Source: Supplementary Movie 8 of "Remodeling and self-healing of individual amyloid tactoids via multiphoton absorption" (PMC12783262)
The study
The authors use a focused femtosecond infrared laser (810 nm, about 100 fs pulses), absorbed by multiphoton absorption, to heat chosen regions of single tactoids and disturb their order. Tactoids are liquid-crystal droplets that separate from a suspension of short β-lactoglobulin (whey protein) amyloid fibrils at pH 2 in a sealed glass capillary. There are no cells.

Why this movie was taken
It tests one of two cutting directions. A cholesteric tactoid, in which fibril orientation rotates from layer to layer, was cut into two parts along its H axis, perpendicular to the bands; a companion movie shows a cut along the bands (2R axis). The tactoid is a hybrid: it contains fluorescent nanoparticles (green), which line up with the fibrils and make the layers appear as bright and dark bands. Single-panel confocal fluorescence view. Other round green bodies in the field are not identified by the paper. The printed clock (h:min:s) runs from 0 to about 9 min 54 s. Scale bar 25 µm.

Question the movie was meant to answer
What happens to the two parts, their bands and the overall shape after a cut across the bands, and over what time?

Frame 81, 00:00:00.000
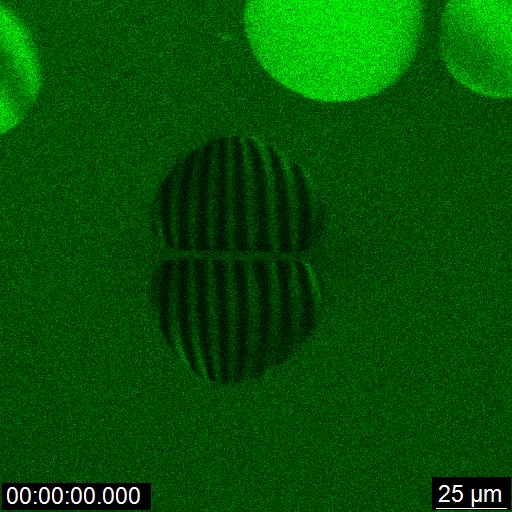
The system is a cell-free droplet of short, rigid β-lactoglobulin amyloid fibrils. Crowded fibrils gain freedom by aligning, so a fibril-rich ordered phase separates from the dilute, disordered suspension. Fibril chirality twists each layer relative to the next, and interfacial tension, elasticity and a preference for fibrils to lie along the surface set the droplet's shape. The nanoparticles report this order: bands about 7 µm apart, presumably half a helical turn, mark the rotating layers. The tactoid averages only about 0.6 of the suspension's signal, but this need not mean it holds fewer nanoparticles, because fluorescence from comparable amyloid tactoids depends on fibril angle to the polarized excitation (PMC11468577).

The cut is already made. A gap of roughly 3 µm crosses the bands and divides the tactoid, nearly 90 µm long, into two similar halves. The gap's signal rises to about three-quarters of the suspension's, against about half beside it, suggesting it contains disordered material, although whether the fibrils there were disordered, displaced or damaged cannot be told. Order survives right up to both cut faces, and the bands still nearly line up across them, so disruption is local. The faces remain almost flat, with rounding at their corners, a shape surface tension should not favour. Some fibril layers must also meet these faces end-on, at an anchoring cost. The test is whether the halves round up separately or rejoin and reconnect their layers.

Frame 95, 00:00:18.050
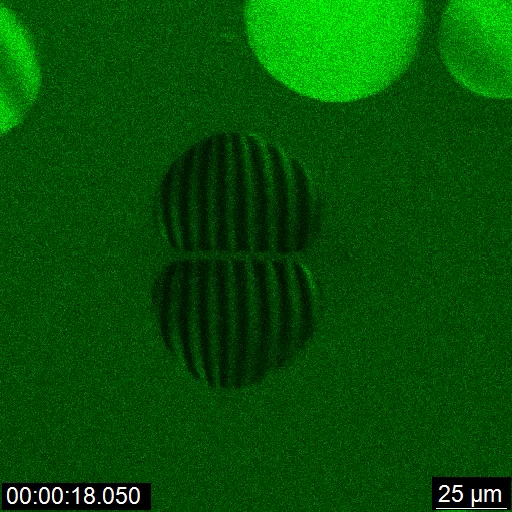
The two halves have started to relax as separate droplets, with interfacial tension acting on the sharp edges left by the cut. The corners have rounded back, so each flat cut face has shortened from about 50 µm to roughly 45 µm, and the notches at either side have widened. The far poles have also moved outward by about 1.5 µm each, gradually, while the gap's centre stays 3–4 µm wide. The halves are therefore changing shape, not simply drifting apart: fibril-rich material is probably flowing from the corners into the rest of each half.

The cholesteric order survives this flow. Band number and spacing look unchanged, and the outermost layers bend inward along the rounded corners, consistent with fibrils preferring to lie along the new surface. The centre may lag because its flat face has little curvature to drive flow, and because suspension must be drawn into a narrow slit. The layers have not reconnected, but later fusion remains possible.

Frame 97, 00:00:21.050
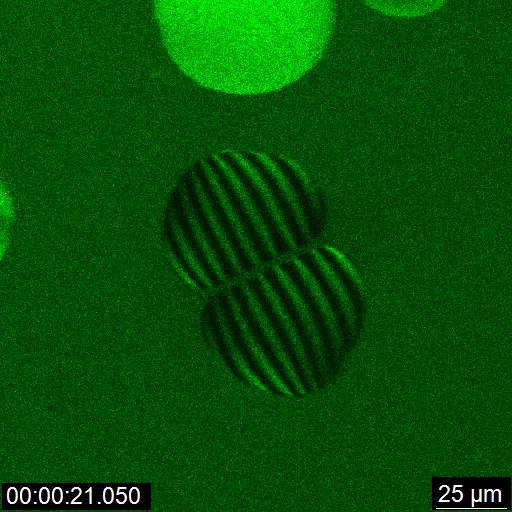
The two halves have barely relaxed further in these 3 s and remain paired, separate droplets. The apparent turn of about 27° is shared by the neighbouring bodies, which keep their positions relative to the tactoid, so the view (or the whole sample) rotated and no torque from the cut is implied. Measured along their common axis, the pair is about 91 µm long, the facing surfaces still run for roughly 45 µm, and a thin gap persists, perhaps slightly narrower and less distinct.

The bands turned with the rest of the field and keep their spacing, so the cholesteric twist is intact in both halves, and their layers still roughly line up across the gap. The bright bands stand out more while the suspension's signal and the halves' outline stay almost unchanged, so a gain change or refocusing explains it poorly. Aligned fibrils and nanoparticles are probably excited differently as they turn relative to the laser polarization, as in other amyloid tactoids (PMC11468577); it is not evidence of stronger fibril order. Rounding therefore looks slow compared with seconds, probably because the crowded fibrils flow viscously and the suspension drains through a narrow gap. Neither fusion nor separation is yet favoured by the evidence.

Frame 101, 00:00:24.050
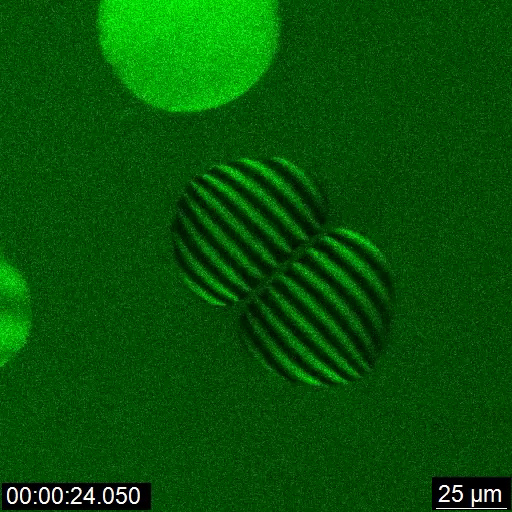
The two halves changed shape very little over these 3 s and remain paired but unfused. The pair is still about 92 µm long, and its facing surfaces still run for roughly 45 µm across a narrow gap. The further turn of about 16° is again shared by the large neighbouring body, which keeps its distance from the tactoid, so it says nothing about torque in the halves.

Each half keeps its cholesteric twist, with band number and spacing preserved. The layers at the notches follow the rounded corners, while most interior layers run straight until close to the gap, as expected if fibrils re-anchor along a new surface mainly where that surface has curved. The bands are clearer across both halves, but focus or changed orientation to the laser polarization could cause this, so it need not mean stronger order.

Opposing bands still come close without clear continuity. The thin layer of suspension probably keeps the halves apart for now and drains slowly, so both fusion and separation remain possible.

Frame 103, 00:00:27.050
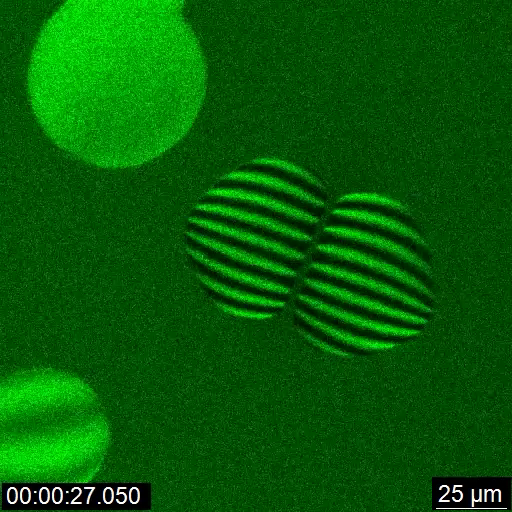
The two halves remain separate and have barely relaxed in these 3 s: the pair is still about 92 µm long along its common axis, and each half keeps its band count and spacing. The gap now reads more clearly as a continuous strip with a signal like the surrounding suspension, so no bridge of ordered fibrils is evident in this plane. Facing surfaces span roughly 42–45 µm, so any further rounding is within measurement error. The turn of nearly 30° is again shared by both neighbouring bodies.

The bands brighten with this turn, while the suspension and the large neighbour do not. A general gain change is therefore less likely. Aligned nanoparticles probably absorb polarized light differently as their layers turn, although refocusing remains possible; neither requires the fibrils to reorder.

The intact gap suggests that drainage, or the cost of reconnecting layers, is delaying fusion, but slow separation would look the same so far.

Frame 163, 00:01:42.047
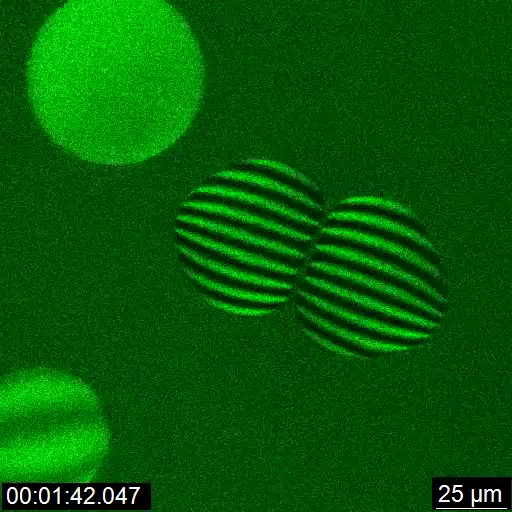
The two halves keep rounding up as separate droplets, now clearly and on a scale of tens of seconds to minutes, which supports the earlier inference of slow viscous flow. The pair lengthens from about 92 to 100 µm, fastest at first (about 7 µm per minute) and at about 3 µm per minute by the end, as expected when the driving curvature is being used up. The facing surfaces shorten from about 41 to 34 µm as the notches deepen, yet the gap between them does not widen and looks thinner. Each half is therefore lengthening along the common axis and narrowing slightly across it. Interfacial tension is probably driving fibril-rich material out of the corners, and each half braces against its partner as it reshapes. The banded neighbour stays the same size, so a focus shift is an unlikely cause.

Each half keeps its nine bright bands, and their spacing shrinks by only 2–3% as the half narrows, so the flow reshapes the layers without unwinding the twist. Layer ends near the notches bend along the newly curved faces, consistent with re-anchoring. No band clearly crosses the gap. Simple drifting apart is now less likely, but the thinning gap could still break and allow fusion.

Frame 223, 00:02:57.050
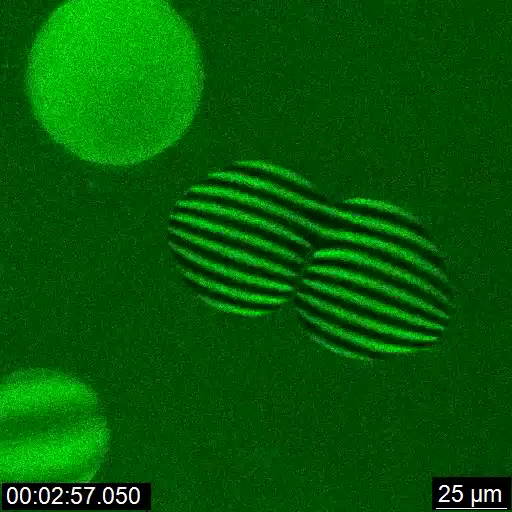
The two halves have begun to fuse, from one notch inward. For most of the interval they stayed separate while the pair lengthened from about 100 to 104 µm across a thinning gap. Between about 2:33 and 2:42 an ordered bridge appeared at the notch on one side, and by 2:57 it occupied roughly half of the interface, leaving a slit of nearly 20 µm that still reaches the opposite notch. Slow thinning thus gave way to joining within tens of seconds, as expected once a film of suspension ruptures and interfacial tension widens the neck. Films between other droplets often thin fastest at the rim, which could explain the start here, although contact may have begun outside this plane.

The layers rejoin as the halves merge: the second and third bright bands of one half now cross the bridge and bend to meet the second and third of the other. The outermost bands end at the notch, and layers facing the slit still curve around its tip. Both halves carry nine bright bands and are joining band for band, so no layer needs to be lost or ended in this plane, only bent.

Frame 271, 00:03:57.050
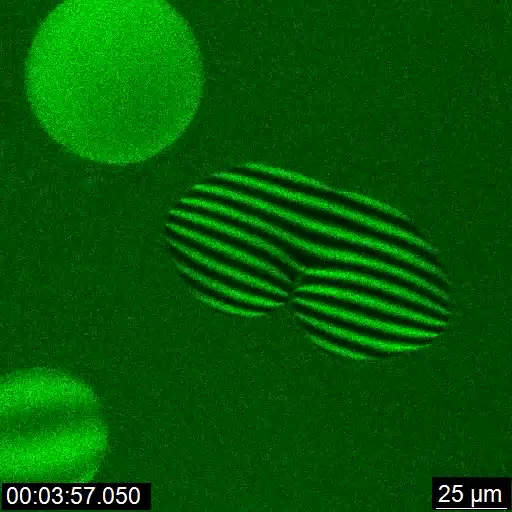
The halves continue to fuse by zipping shut from the joined side, and their layers reconnect as the neck widens. The slit recedes gradually toward the open notch, from nearly 20 to roughly 8 µm, while the opposite notch fills to a shallow dip. Interfacial tension probably drives this by pulling fibril-rich material into these sharply curved places and driving suspension out of the slit. The pair stays about 104–105 µm long, so its far poles have not yet been drawn in: so far the flow is mainly local.

About four bright bands now cross the neck, up from two, including the outermost ones that had ended at the notch. Away from the neck, band spacing is preserved, so fusion is rejoining twisted layers rather than erasing the twist. At the slit tip, layers of one half dip steeply while those of the other arch away, leaving a widened dark wedge. This suggests concentrated elastic distortion, perhaps a defect moving with the tip, though the frame cannot identify its type.

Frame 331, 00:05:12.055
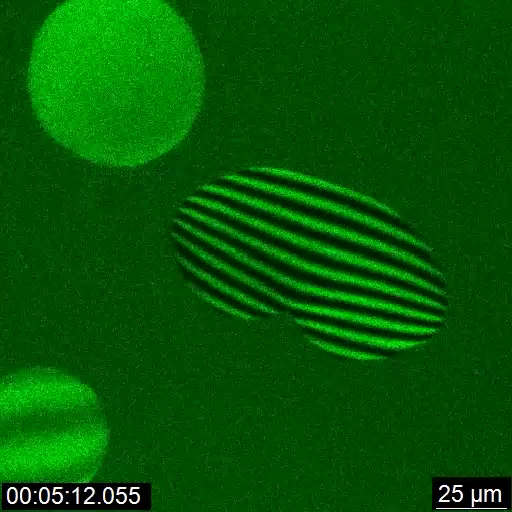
The halves have now fused along almost the whole interface, and interfacial tension is beginning to reshape them as one droplet. The slit has closed to a blunt notch on the last-joined side, while the opposite side, which had a shallow dip, now bulges smoothly. The far poles have also started to draw in: total length falls from about 105 to 100 µm, speeding up to about 5 µm per minute in the second half of the interval. Flow that was mainly local is therefore spreading through the body, probably slowed by its viscosity.

The layers reconnect one at a time as the slit tip passes, so seven bright bands now cross the neck, up from about four. Ahead of each join a dark layer at the tip widened into a wedge and then narrowed once the next bright band connected, which supports it being distortion tied to the closing slit, though a small defect could remain. Joined layers still kink near the notch, dipping more steeply in one half, and the last two bands end there. Fusion has thus restored layer continuity faster than it straightens the layers or rounds the outline.

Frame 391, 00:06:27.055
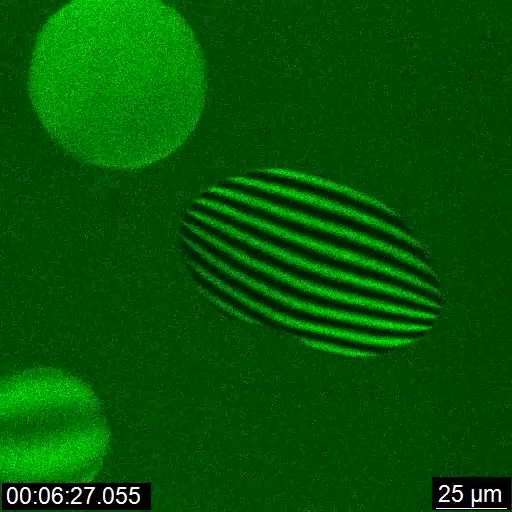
The fused tactoid is now relaxing as a single droplet, with interfacial tension drawing its whole body toward a more compact shape. Both far poles move inward and total length falls from about 100 to 95 µm, while the waist widens by a few micrometres. The blunt notch fills progressively to a nearly flat, slightly dipped edge. Pole retraction is quickest at the start, about 5 µm per minute, and eases to about 4 by the end, so fibril-rich material is now flowing through the full length and no longer mainly at the neck, while the drive is already declining.

The layers are straightening across the old cut as this flow proceeds. Eight bright bands cross it, up from seven, and the sharp kink beside the notch has eased into a gentle bend. The outermost bands of the two halves still stop on either side of the dip, probably because the droplet surface there has not filled out far enough to carry that layer through. The dark wedge is gone, with no obvious defect in this plane, which suggests its elastic distortion relaxed or left through the surface. Band spacing is largely kept, so the cholesteric twist survives rejoining.

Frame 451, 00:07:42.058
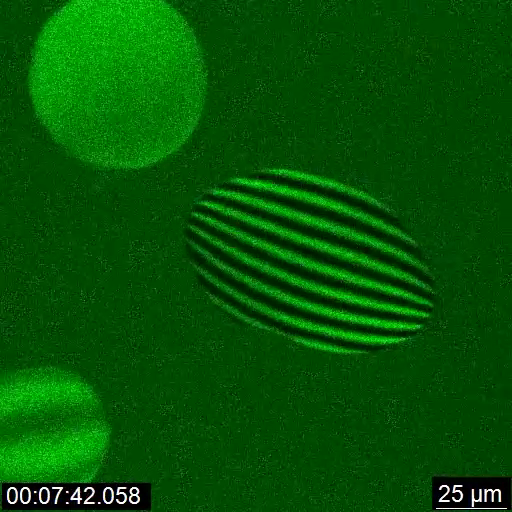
The fused tactoid keeps relaxing toward a single compact spindle, but more slowly. Its poles draw in steadily and total length falls from about 95 to 91 µm, compared with a loss of between 5 and 6 µm over the previous interval of similar length. That is close to the nearly 90 µm it measured just after the cut. The slowing fits interfacial tension having less excess surface and curvature to act on as fibril-rich material moves from the poles into the waist. The dip on the last-joined side has almost filled, leaving a nearly straight edge.

The layers are now close to full continuity. The eight bands already joined bend more gently across the old cut, and the outermost bands of the two halves extend toward each other along the filled edge, with only a faint break left. This supports the idea that missing surface material, not a trapped defect, was holding that layer apart. Spacing is essentially unchanged, so the helical twist probably guided rejoining layer to layer. That edge is still flatter than the opposite one, so recovery is incomplete.

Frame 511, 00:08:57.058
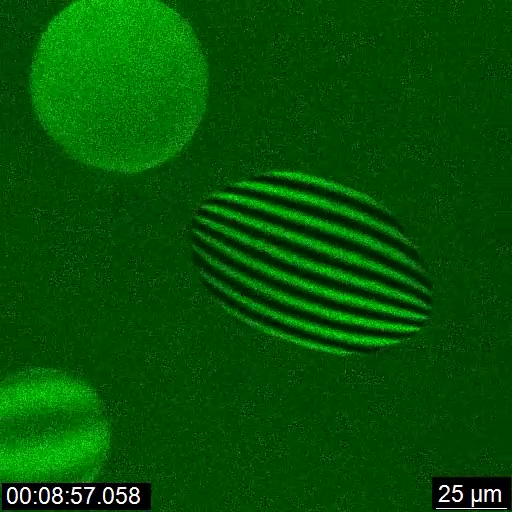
The fused tactoid has restored its last broken layer and keeps relaxing as one droplet, now slowly. The outermost band on the last-joined side closes its faint break early in the interval, and by the end all nine bright bands cross the old cut in this plane. The join came as that edge filled from nearly straight to gently convex, further evidence that missing surface material, not a trapped defect, had held the layer apart.

The poles draw in only 2–3 µm, taking total length from about 91 to 89 µm, so retraction is still slowing. Interfacial tension probably has little excess shape left to correct, while layer elasticity and anchoring favour an elongated droplet over a sphere. Band spacing is unchanged and the interior bends are slight, so the cholesteric twist continues through the former gap. The remaining slow retraction means equilibrium is not yet established, and damage to individual fibrils would not be visible here.

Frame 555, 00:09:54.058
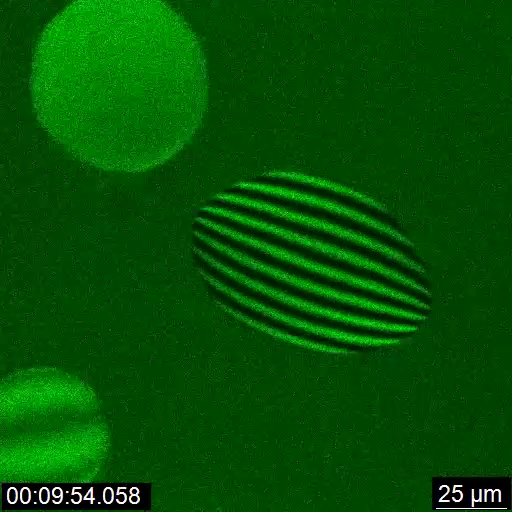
The fused tactoid has almost stopped changing and now behaves as one intact cholesteric droplet. Its length stays near 89 µm, with any further pole retraction within about 1 µm, against 2–3 µm over the previous 75 s. This suggests that interfacial tension is now nearly balanced by layer elasticity and surface anchoring, which keep the droplet elongated rather than spherical. Residual creep too slow to measure in under a minute remains possible.

All nine bright bands still run unbroken across the old cut at unchanged spacing, and their remaining bends are very slight, so no defect is evident in this plane. The length has returned to nearly its value just after cutting. A cut across the layers was thus reversed within ten minutes: the halves rounded, fused from one side, then relaxed together. The preserved twist in each half probably supplied the template for rejoining, although one optical plane cannot exclude defects elsewhere or damage to individual fibrils.

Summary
Short, rigid amyloid fibrils crowd into an ordered, chiral droplet. Interfacial tension favours compactness, while layer elasticity and surface anchoring favour elongation; nanoparticles reveal the layers. At 0:00 the cut is already made: a gap of about 3 µm divides the nearly 90 µm tactoid, but both halves keep their order. Each half then rounds up separately, pushing the pair to about 104 µm by 2:57 while the gap thins.

An ordered bridge appears at one notch between about 2:33 and 2:42, probably where the film of suspension ruptured. The slit zips shut toward the other notch, reduced to about 8 µm by 3:57 and to a blunt notch by 5:12, and layers rejoin one by one behind it, each with its original partner. The fused body then contracts from about 100 µm at 5:12 to 95 µm at 6:27 and 89 µm at 8:57. This decline is close to a single exponential with a time constant of about 2.5 minutes, the form reported for shape relaxation in other amyloid tactoids (PMC9120485). By 9:54 it has nearly stopped, with nine bands continuous. The view's early rotation is shared by the neighbours and is not a response to the cut.

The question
The parts do not stay separate: they round individually, fuse from one side and recover one continuous banded droplet. The frames at 0:00 and 0:24 show separated halves with intact bands, 2:57 shows partial fusion, 6:27 nearly complete reconnection (eight of nine bands), and 9:54 the recovered elongated shape. Separation lasts about 2.5 minutes, the slit closes over roughly the next 2.5 minutes, and relaxation takes several more. The last band closes at about 8 minutes, matching the recovery time the authors give.

The movie answers clearly for this tactoid in this plane. It does not show the cut itself, defects elsewhere or fibril damage. In the companion movie of a cut along the bands, the parts are already joined on one side in the first frame, zip toward the other and close the notch by about 1:30. With one example of each, and no view of how complete either cut was, the faster recovery cannot be assigned to cut direction.

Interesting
1. Fusion begins at one notch, and at the slit tip one dark layer after another widens into a wedge and closes as the next bright band joins. Both halves carry nine bands that reconnect band for band, so the existing layers may act as a template, with the bending strain relaxing or leaving through the surface. The sequence is clear; the mechanism is moderately likely. Three-dimensional polarized imaging of repeated cuts, including halves deliberately offset by half a band, would test it.

2. The tactoid's mean signal rises from about 0.6 to 1.3 times the suspension's as the view turns between 0:18 and 0:27, while the suspension stays level, the large neighbour dims slightly and the outline keeps its size. Brightness therefore probably reports orientation to the laser polarization as well as concentration; in other amyloid tactoids, rotation alone can make cholesteric stripes vanish (PMC11468577). I am fairly confident; rotating the laser polarization on an uncut, stationary tactoid would confirm it.

3. The neighbouring bodies are much brighter than the suspension, and one has far wider bands than the cut tactoid. They may be nanoparticle-rich droplets with a different composition or pitch, but fibril orientation could also raise brightness and an oblique section could widen the bands. The contrast is clear; its meaning is uncertain. Z-stacks at several polarizations, with separate labels for fibrils and nanoparticles, would test it.

